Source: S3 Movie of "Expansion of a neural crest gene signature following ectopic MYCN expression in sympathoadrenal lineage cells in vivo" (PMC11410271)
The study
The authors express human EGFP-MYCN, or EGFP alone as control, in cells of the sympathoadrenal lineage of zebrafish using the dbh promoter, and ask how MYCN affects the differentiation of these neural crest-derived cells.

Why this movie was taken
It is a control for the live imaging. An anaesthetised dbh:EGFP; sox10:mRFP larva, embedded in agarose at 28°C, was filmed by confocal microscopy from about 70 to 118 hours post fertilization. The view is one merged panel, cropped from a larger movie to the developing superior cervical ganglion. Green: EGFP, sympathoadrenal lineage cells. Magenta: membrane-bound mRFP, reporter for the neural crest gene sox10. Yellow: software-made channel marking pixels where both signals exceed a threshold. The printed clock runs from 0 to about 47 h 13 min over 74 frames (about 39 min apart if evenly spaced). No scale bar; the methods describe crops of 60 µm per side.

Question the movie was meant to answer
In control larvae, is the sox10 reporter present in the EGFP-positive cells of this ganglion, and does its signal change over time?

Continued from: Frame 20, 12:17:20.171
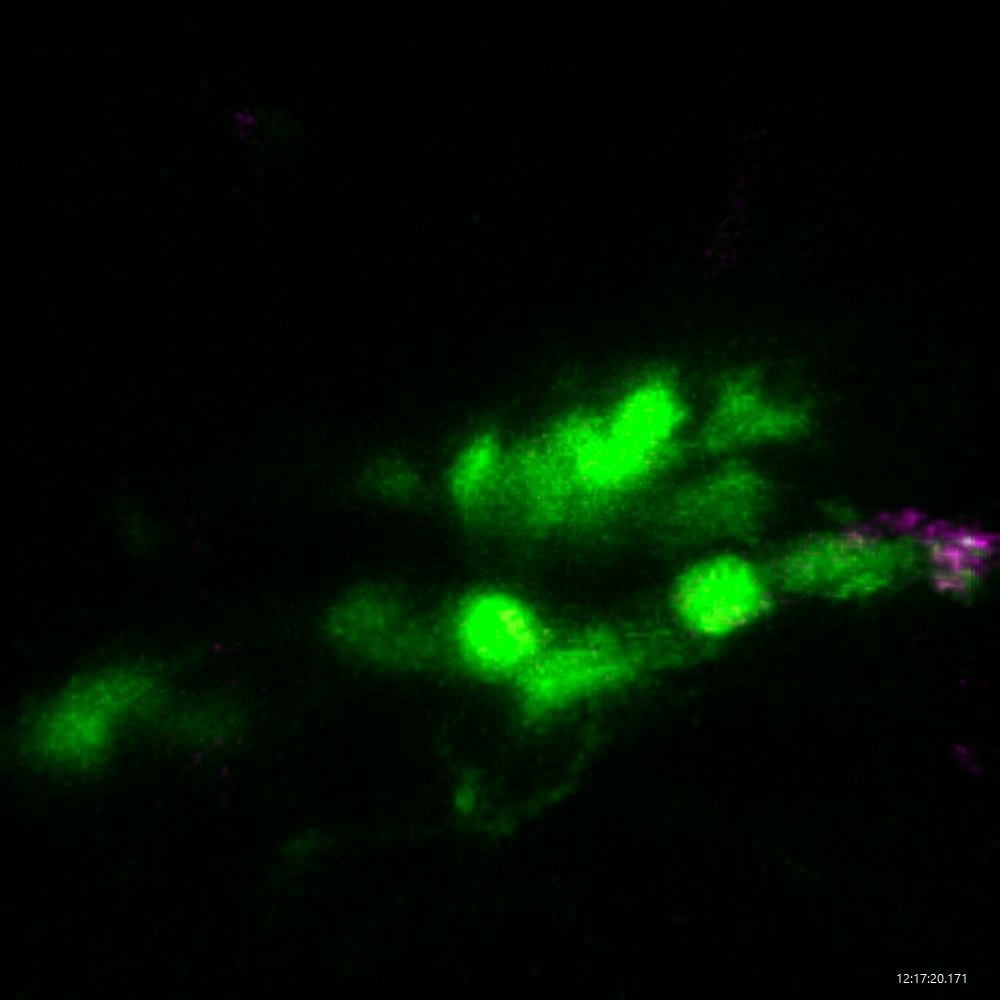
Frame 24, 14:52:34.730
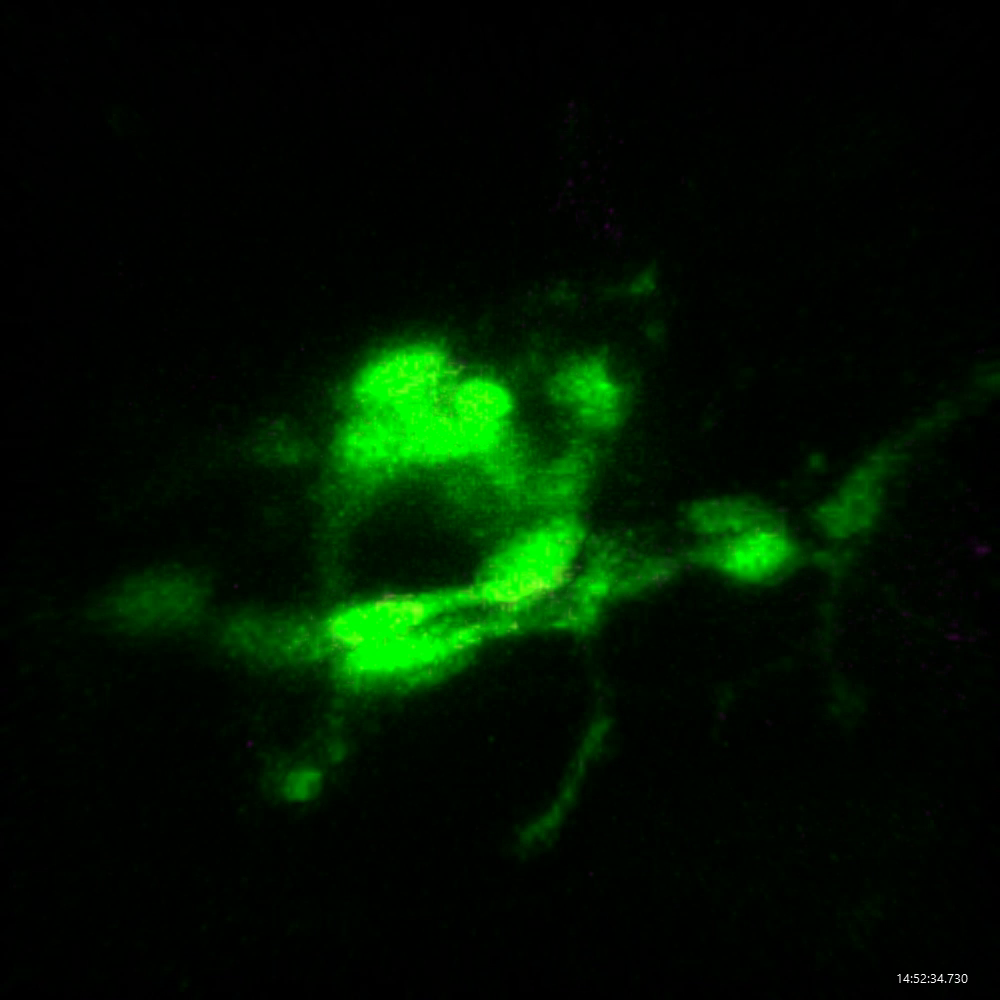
The sympathoadrenal cells are knitting into a tighter, more connected ganglion while extending processes. Beneath the round soma, a neurite appears by 13:35 and roughly doubles in visible length by 14:14, fitting axon or dendrite outgrowth, then largely holds its reach. Its origin is unclear because the newcomer's thickening fibres run through the same place. The strand-side cell and round soma draw closer and lose their near-spherical shapes without visible division, weakening the mitotic-rounding idea. Above them, the upper cells compact, with fainter EGFP bridging down to the row.

A late shift of the larva by about 11 µm exposes another EGFP-positive cell beyond the row with a long, axon-like process and finer branches. The body on the lost neuron's side also brightens; neither can be traced back to that neuron, so its fate stays open.

The intense sox10:mRFP does not settle like an arriving glial cell. It is among the central cells at 12:56, back on the far side at 13:35, then lost here, although the wider companion view shows similar bright material just below the row at 14:14 and 14:53. One sox10-positive cell shuttling tens of micrometres per frame, or several, would fit. Overlap lines the round soma's lower edge at 14:14 and by 14:53 is widespread, including the upper cluster, just as EGFP peaks; with mRFP there still weak, brighter EGFP probably lifts more pixels over the threshold.

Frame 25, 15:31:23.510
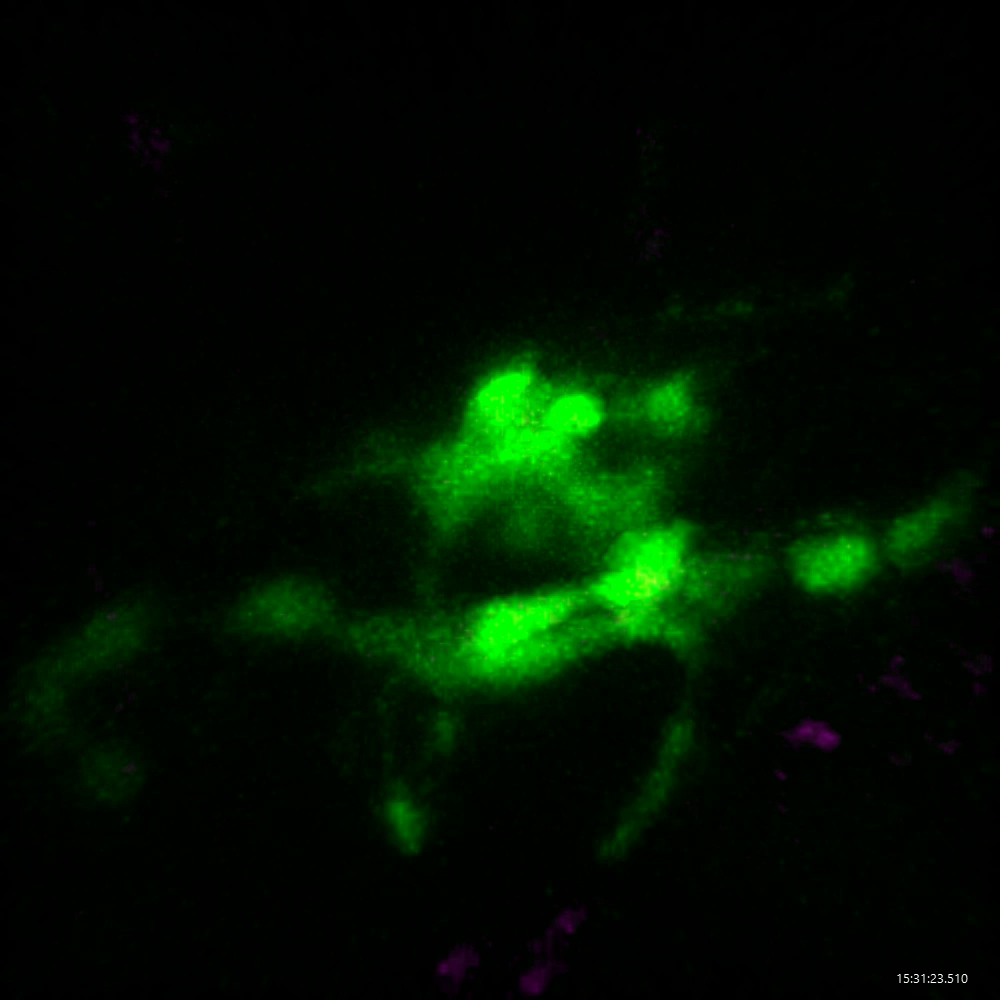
The sympathoadrenal cells hold their connected arrangement while the larva shifts most of the way back along its axis, carrying the ganglion with it; the reversal points to movement of the animal rather than migration or growth. The displacement is uneven: the strand-side cell travels farther than the body on the lost neuron's side, so the row shortens. The cells may be packing together, though a tilt could also shorten it, and the dimmer, more diffuse upper cluster suggests a changed depth.

The round soma now merges with the newcomer's fibres beneath it, and the two-lobed body beyond becomes a single oval. The neurite below keeps its length, so its fast outgrowth remains paused. On the opposite side, the shift brings in a faint, elongated EGFP cell and a rounder one, so the lineage extends beyond the crop.

Irregular sox10:mRFP patches appear outside the row, probably glia or other crest-derived cells coming into view. Overlap drops by about two-thirds in one step, mainly in the upper cluster as its EGFP dims, and stays densest in the round soma. A fall this fast, tracking EGFP, reflects the detection threshold more than any change in sox10 reporter.

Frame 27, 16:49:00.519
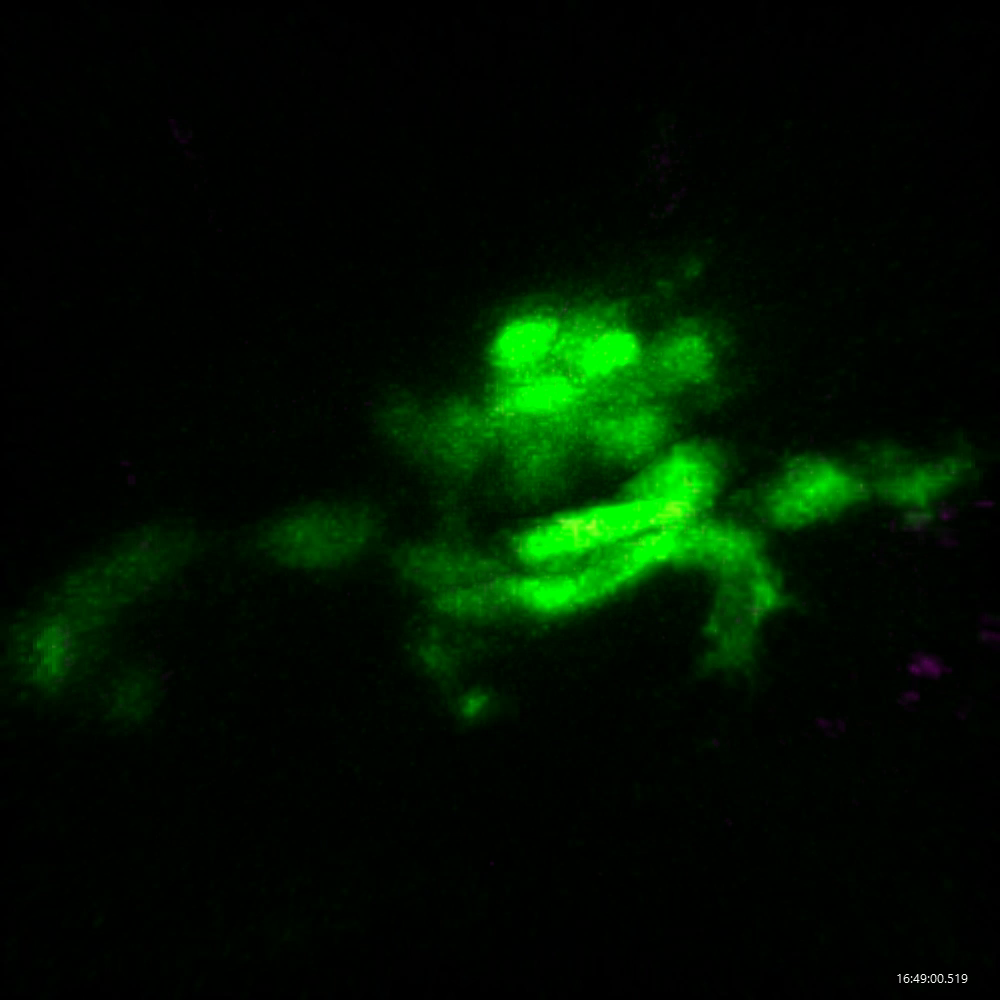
The central sympathoadrenal cells align side by side, and their thin processes below the row shorten. The strand-side cell and round soma, blocky at 15:31, now form part of two parallel spindles split by a dark seam, which looks like neurons bundling along a shared axis, though a tilted section could also draw them out.

The lower spindle runs straight into the process beneath the round soma, so that process probably belongs to the newcomer. By 16:10 its slender neurite is a short stalk ending in a bulb; by 16:49 a broad, bent extension with spiky edges lies there. A collapsing tip that then spreads anew would fit, but so would a displaced cell body. The other process below the row shortens too, so tilt may contribute.

The upper cluster resolves into at least four somata, probably from a better section rather than division.

Overlap dots the upper spindle but is scarce in equally bright upper somata, which argues against simple EGFP bleed-through and for low, uneven sox10 reporter.

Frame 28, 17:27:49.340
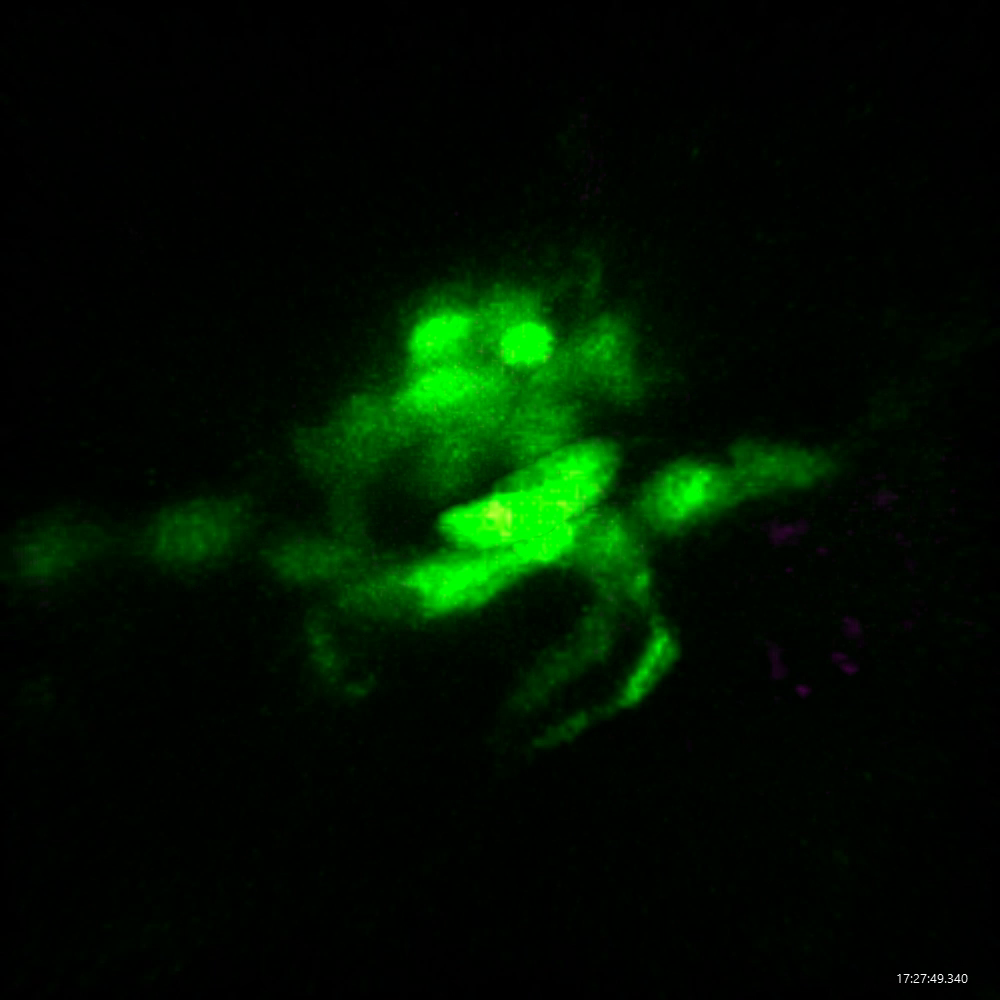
The newcomer's bent extension now looks like a branching neurite rather than a cell body. Where a broad, spiky sheet lay at 16:49, two slender processes curve beneath the row: a dim inner one, and a brighter outer one with a thickened stretch and a thin tip. No soma appears there, which weakens the displaced-cell alternative. The outer branch reaches several micrometres farther from the row, an amount growth cone-driven outgrowth could cover in 39 minutes. A flat growth cone may have split into branches, but focus could also have revealed fibres already present.

The two spindles become shorter and plumper and press together, with the seam partly closed, so their stretched shape was transient or tilt-dependent. One upper soma rounds up, without visible division. The row's outer cells drift farther than the upper cluster, so the ganglion still deforms as it moves.

Overlap is a small patch in the upper spindle and almost absent elsewhere, so sox10 reporter remains low, local and without a trend.

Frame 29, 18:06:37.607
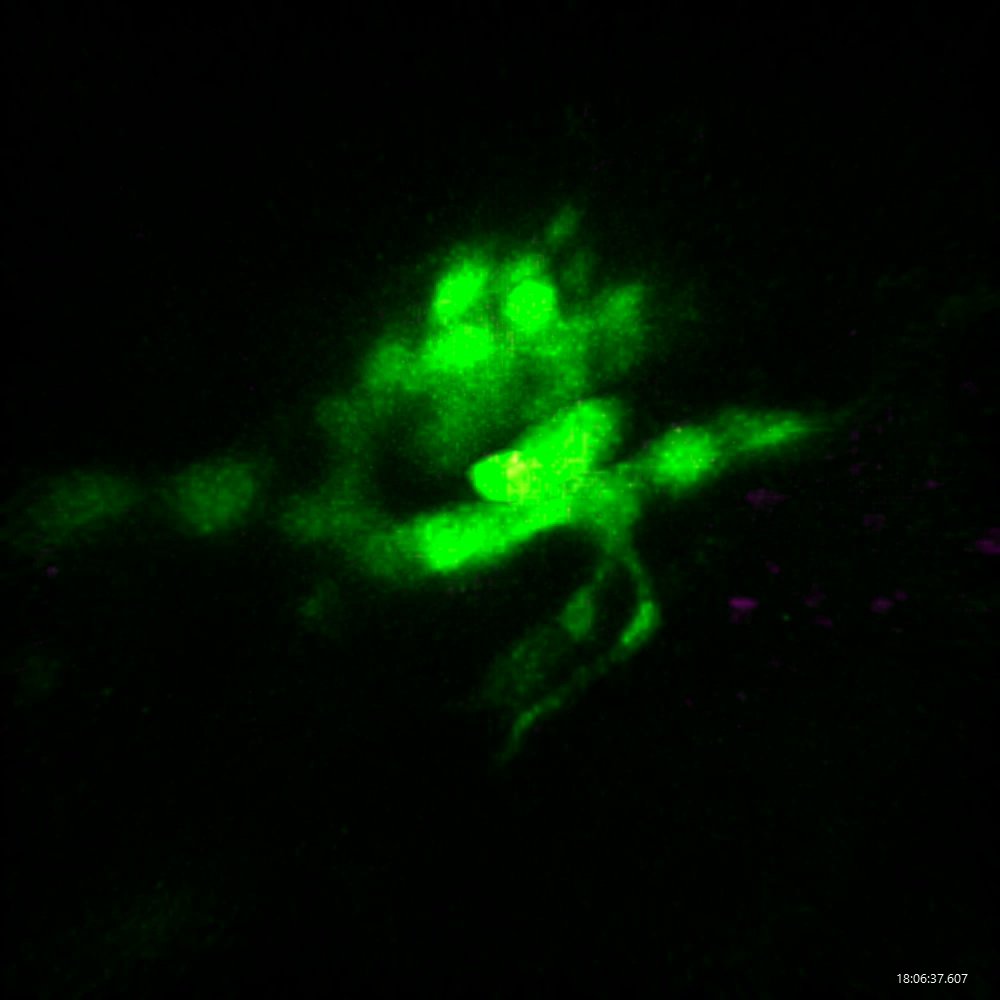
The newcomer's outer neurite keeps growing, at a pace that fits growth cone-driven outgrowth. Its thickened stretch moves only with the ganglion's drift, while the thin tip gains roughly 5 µm beyond that, so extension is concentrated at the far end. The inner branch, a dim band at 17:27, becomes a fine stalk with a bulb and a faint haze beyond: perhaps a varicosity or a growth cone, though sharper focus may have revealed it. Both branches now meet at one stalk near the end of the lower spindle, strengthening the case for one branching neurite, although two bundled fibres remain possible.

The upper spindle develops a notch between a small rounded end and a broader lobe, so it may be two overlapping cells rather than one. Its persistent software overlap sits near that notch, where membrane mRFP on abutting cells could concentrate; glial membrane between them is also possible. Overlap elsewhere stays sparse. The row's two sides draw slightly together, consistent with packing or tilt, and sox10 reporter still shows no trend.

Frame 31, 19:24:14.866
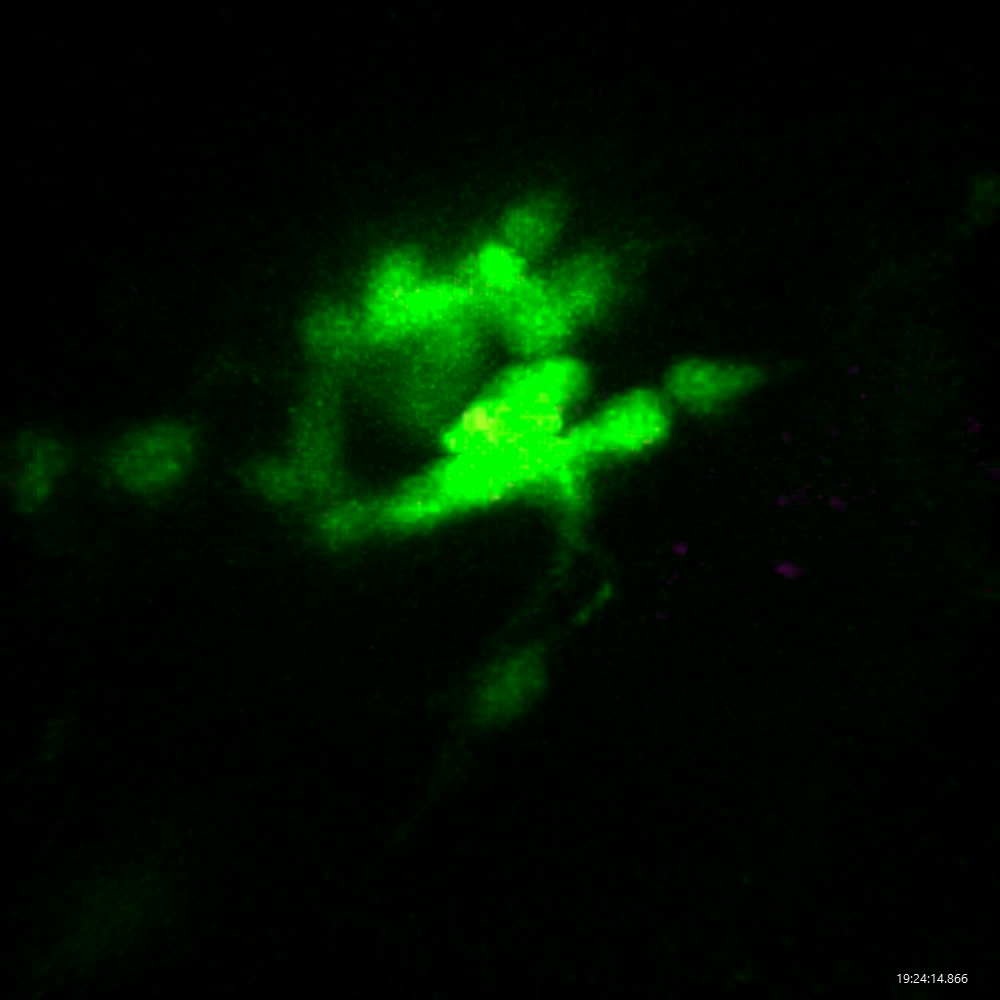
The process below the row extends farther from the ganglion, and a compact EGFP-positive body now rides along it. The diffuse haze beyond the inner branch gathers into a tapered mass by 18:45, then an oval of about 8 µm by 19:24. Set against the drift, it moves a few micrometres outward, with a hair-thin tip ahead of it that reaches more than 40 µm from the row and only a faint stalk behind. It could be a large growth cone or varicosity, but its near-soma size also fits a small cell moving with a leading process, so I dismissed the displaced-cell alternative too soon. The outer branch breaks into a faint streak, through retraction or focus.

The spindles' seam closes as the lower one narrows, and the nearest cell toward the sox10-positive patches comes to abut them, consistent with packing, though overlap in depth could look alike.

Software overlap persists at the upper spindle's end even as its notch becomes less distinct, so the sox10 reporter remains local, without a trend.

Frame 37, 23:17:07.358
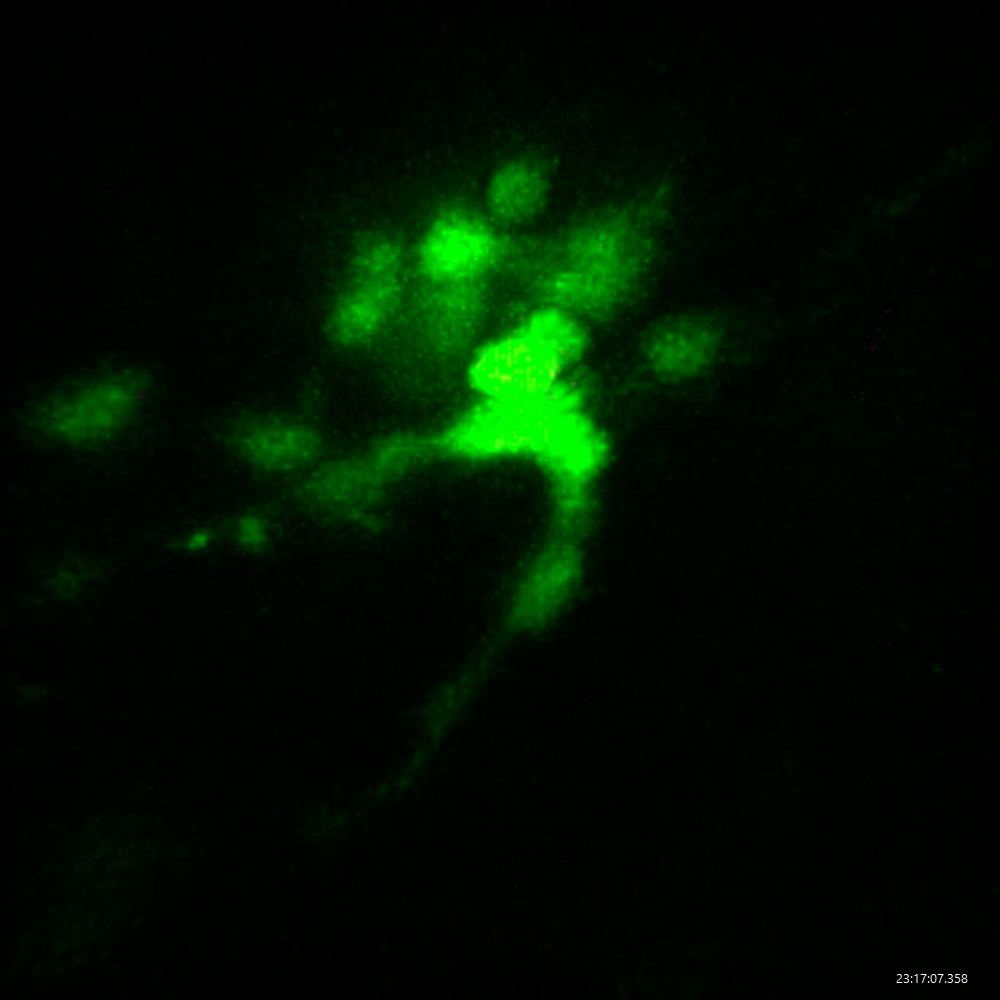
The lower sympathoadrenal cell consolidates its branching outgrowth into one long neurite. The process thickens at its base, broadens into a sheet by 21:20, forks by 21:59, then by 22:38 tapers into a single fine fibre. Its visible end jumps about 10 µm at 22:38, which would fit one branch advancing while the other withdraws. However, that puts it only about 42 µm from the row, no farther than the hair-thin tip at 19:24, so much of the jump may be a fine tip becoming visible again. A few further micrometres by 23:17 are more likely new growth. The oval body never travels on; it blends into the sheet, and a similar swelling ends up closer to the ganglion, which favours a growth cone or varicosity over a migrating cell.

The spindles' seam reopens by 21:20, so they remain two closely packed cells, while the lower one becomes compact. The upper somata become separately visible, through loosening or a changed section. Beads beyond the row's dim end probably belong to another neurite.

Software overlap falls to about half its 19:24 extent, though a bright mRFP spot marks the upper cell at 20:42. The equally EGFP-bright lower cell shows almost none then, so this isn't simple bleed-through. mRFP in the crop has nearly vanished, but the nerve crossing the ganglion in the wider companion view is undimmed, which argues against general bleaching; depth or true decline remain.

